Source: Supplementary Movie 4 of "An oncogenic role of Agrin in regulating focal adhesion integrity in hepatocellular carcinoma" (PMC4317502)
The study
The authors lower Agrin, a secreted and cell-surface proteoglycan, in cultured human liver cancer cells and test what this does to cell growth, movement, attachment and signalling.

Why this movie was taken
It belongs to a set of three comparing control cells, Agrin-depleted cells, and depleted cells given soluble Agrin. According to its caption and file order, this one shows metastatic MHCC-LM3 cells depleted of Agrin by shRNA. This is not fully certain: the frames carry black arrows, which only the captions of the other two movies mention (there they indicate focal adhesions). The cells express paxillin-GFP (green), a marker of focal adhesions, the sites where a cell grips its substrate; the grey image is transmitted light (differential interference contrast). Cells were trypsinized, plated on fibronectin-coated dishes and imaged live from 3 h after plating for 7 min, one frame per minute (7 frames). Single panel; no clock or scale bar is printed.

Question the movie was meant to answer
What do the focal adhesions of a cell with reduced Agrin look like, and how do they behave over several minutes on fibronectin?

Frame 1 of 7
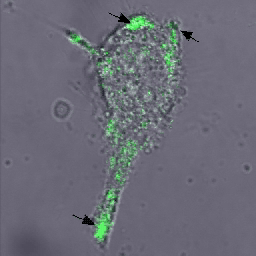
A liver cancer cell holds fibronectin through integrins, whose cytoplasmic tails recruit talin, vinculin and the scaffold paxillin and so couple the matrix to contractile actin. In other migrating cells, small adhesions form behind the leading edge and either turn over within minutes or mature, with myosin activity, into elongated plaques. Agrin, outside the cell, supports integrin and focal adhesion kinase signalling, and liver cancer cells without it have been reported to show fragmented adhesions that soluble Agrin restores [PMC5836077]. This cell may not be the depleted one: the printed arrows, which only the control and rescue captions mention, point to a cell that has Agrin.

Three hours after plating, the cell has attached but spread unevenly: a thick, granular body extends one long, broad process and one thin one, with no wide, flat lamella. Paxillin-GFP is concentrated in a cap at the end of the body opposite the long process, in a band along one flank and near the tips of both processes, so the cell probably grips mainly at its extremities. The cap is broad, and the long-process patch is drawn out along the process to roughly 2.5 times its width; neither is the fan of slender streaks typical behind an advancing edge, and some of the brightness may come from cell thickness. The scattered specks over the body are probably cytoplasmic paxillin or noise. One frame cannot show turnover or direction of travel.

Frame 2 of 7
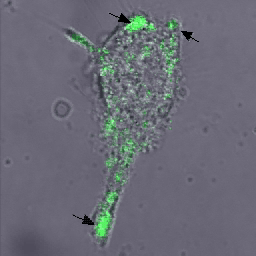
The cell keeps its main grips over this minute while paxillin on one flank regroups. The cap on the body and the patch near the tip of the long process both persist, and neither process visibly extends or retracts, so these anchors outlast one minute. That fits other adherent cells, where most paxillin molecules exchange with the cytoplasm within a minute or a few while about 20-40% stay bound [PMC2627934, PMC6639384], so the adhesion holds its place as its molecules turn over.

The flank band is less stable: paxillin at the corner of the body has risen almost threefold into a distinct spot, while the stretch just below has lost most of its signal and the rest has become a looser cluster. The cell may be strengthening a small grip at the corner, though sliding of paxillin along the edge would look the same. In the thin process, paxillin is spread more evenly along the shaft than before, which could be redistribution or a small focus shift.

Faint threads beyond the cap and flank are probably retraction fibres or filopodia; if the former, the cell once spread wider.

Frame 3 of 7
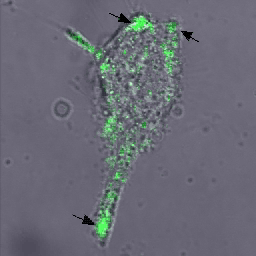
The cell keeps the same anchors for a second minute, but the free margin between the cap and the thin process has drawn inward. Most of this retraction falls in this minute; since the start the middle of the margin has moved by roughly 3-4% of the body's width, changing from slightly bowed out to nearly straight. Myosin tension on an edge held at its ends is a plausible cause, though no myosin or actin is labelled. Elsewhere the outline is steady: neither process clearly changes length, and no lamella forms.

Paxillin-GFP still marks the cap and the tip of the long process, though both patches look slightly smaller and the cluster just behind that tip is dimmer. Total paxillin signal has not fallen, so bleaching is unlikely; a brief loss of paxillin or a slight focus change remains possible. Along the flank, paxillin has gathered again into a denser cluster below the corner spot, which persists.

Paxillin is also more concentrated at the base of the thin process and on the adjoining cell margin, possibly a small adhesion bearing the pull of that process, though thicker cytoplasm there could look similar. The cell shows no clear new adhesion ahead of an advancing edge.

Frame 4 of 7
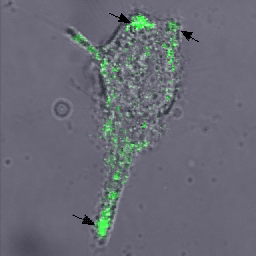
The cell still holds by the same terminal anchors, and paxillin begins to build on the body-facing side of the one in the long process. Paxillin-GFP stays dense in the cap and near the tip of that process, and both patches regain the area they had lost, so the earlier shrinkage was more likely fluctuation. Behind the tip, the signal bordering the patch has risen by about half, as if paxillin were joining its inner end; one interval cannot show whether this will last.

Between the cap and the thin process, the free margin holds its new position instead of drawing farther in. It looks slightly more curved because its end near the cap lies a little farther out, and it now runs into the base of the process as a smooth arc. In other adherent cells such arcs balance tension along the edge against tension in the cortex [PMC8391736], so actomyosin tension is plausible here, though a focus shift could contribute, because the lower flank edge also looks sharper.

The weaker sites remain unsettled: the flank cluster has thinned, the patch where the body narrows toward the long process has dimmed but stays in place, and the spot at the base of the thin process has spread along the adjoining margin. That last site therefore looks less like a stable adhesion than I proposed. Both processes keep nearly the same length.

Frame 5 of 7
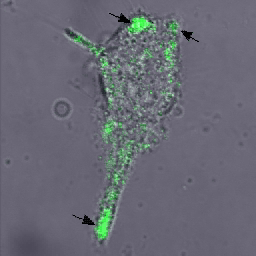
The cell keeps its end anchors for a fourth minute, and the adhesion in the long process lengthens toward the body. Paxillin-GFP there now forms a longer streak reaching back along the shaft, continuing the build-up at its inner end, while the separate spots behind it have become more diffuse. In other cells maturing adhesions elongate in a similar way along actin bundles, given enough myosin activity to drive actin flow [PMC3726642], so this could be early maturation. The tip of the process itself has not clearly advanced. The cap fills out and brightens, and the patch where the body narrows has partly recovered, so its earlier dimming was probably fluctuation rather than disassembly.

The margin between the cap and the thin process stays where it was. A faint, rounded body lies against the outside of this notch, as it did at 1 and 2 min; it could be a bleb or out-of-focus debris. A second dark line just inside the margin near the base of the process is probably a fold or a focus effect. Neither shows that the margin has relaxed.

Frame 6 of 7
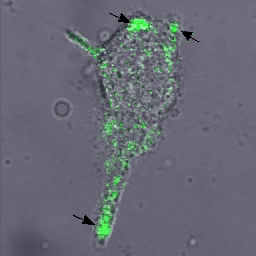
The cell enters its fifth minute on the same end anchors, and paxillin again moves within sites rather than marking a new front. In the long process, the brightest core of the streak has shortened toward the tip, but the dimmer streak still reaches as far toward the body as before, with separate spots behind it. The site has therefore been rearranged inside without losing the length it gained, which leaves slow growth toward the body possible.

The cap persists, and the corner spot is brighter with a denser core, so this smaller anchor has outlasted the shifting flank cluster below it. Paxillin is also more visible in the lobe where the body narrows, but too diffuse to call an adhesion.

The margin between the cap and the base of the thin process holds its place as one taut edge. The rounded body I noted outside it now shows as a complete ring, separate from the margin. Similar ringed bodies lie away from the cell, so drifting debris is likelier than a bleb. Neither process clearly changes length.

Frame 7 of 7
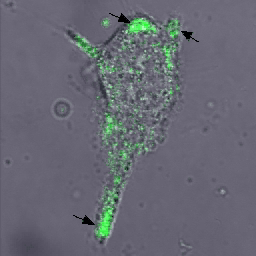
The cell ends the six minutes on the same two strong grips, without moving, and the one in the long process is longer than at the start. Near its tip, paxillin-GFP again has a bright core reaching toward the body, as the spots behind it fade. The inner end has crept toward the body since about 3 min while the outer end shows no lasting advance, giving a net gain in length of about 15-20%. This could be adhesion growth along actin; a rise in overall signal explains only part of it, and focus may add some. The cap has spread sideways. The corner spot persists but has loosened and dimmed, so its denser core last time was not steady maturation, while paxillin in the flank cluster below has drawn into a denser streak.

The notch edge remains smoothly concave and has not recovered its starting position, consistent with contractile actin held between anchors. The ring there is gone, and a speck with signal in the paxillin-GFP channel now lies farther out, either drifting debris or a shed cell fragment.

The cell thus keeps a few terminal adhesions and shows no advancing lamella. This cannot be assigned to low Agrin, because the arrows make a control or rescue cell more likely.

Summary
The cell grips fibronectin through integrins, whose tails recruit paxillin and other adaptors that link the matrix to contractile actin. At 0 min (3 h after plating), it has attached without a broad lamella: a thick body bears one long and one thin process. Paxillin-GFP is densest in a cap at the end of the body opposite the long process and near that process's tip, with weaker sites along one flank and where the body narrows.

From 0 to 6 min both strong sites persist and neither process clearly changes length. The long-process site lengthens toward the body by about 15-20%, mainly from 3 min on; its bright core shortens at 5 min, but the whole streak does not. By 1 min paxillin gathers at the corner of the flank into a lasting spot above a shifting cluster. The margin between cap and thin process draws inward over the first 2 min, by roughly 3-4% of the body's width, and then holds, probably under actomyosin tension.

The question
The movie answers how this cell's adhesions behave, but probably not for low Agrin. Only the control and rescue captions mention arrows. Of the set's three paxillin-GFP files, two carry arrows, including this one, and the third has none; the file captioned as control adhesions shows only transmitted light. File order is therefore unreliable, and this cell is more likely a control or a rescued cell than a depleted one, though this is not proven.

Its paxillin-rich sites are few and mostly peripheral, rather than many slender streaks behind an advancing edge. The two strongest last through all seven frames, the corner spot from frame 2, and the dimmer patch where the body narrows stays in place throughout while its brightness varies. The other arrowed movie likewise shows large, lasting patches at the free margins of a cell cluster; in the one without arrows, the clumps lie mostly inside the margin. Reported work finds fragmented adhesions after Agrin loss, restored by soluble Agrin [PMC5836077].

Seven minutes cannot give lifetimes: mature adhesions in another cell line lasted about 55 min [PMC3726642]. The brightest sites are clipped in the image, and noise, focus and cell thickness blur small changes. One field per condition cannot show cause.

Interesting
First, the adhesion in the long process lengthens at its body-facing end while the process tip shows no clear advance. I am moderately sure of the lengthening, because it survives scaling for the overall rise in signal, and less sure that it is maturation along actin. TIRF imaging of paxillin with an actin reporter for 30-60 min would show whether it continues and follows an actin bundle.

Second, the free margin between cap and thin process retracts between frames 1 and 3 and then stays put, perhaps because a contractile actin cable between anchors has reached balance. I am fairly sure of the movement, less of the cause. An actin reporter with blebbistatin, or laser cutting of the edge, would test for tension; the arc should relax.

Third, faint threads extend beyond the cap, flank and thin process. If they are retraction fibres, the cell may have spread wider and withdrawn; if filopodia, it is probing. I am unsure which. Imaging from plating onward with a membrane marker would show whether they are left behind or grow outward.

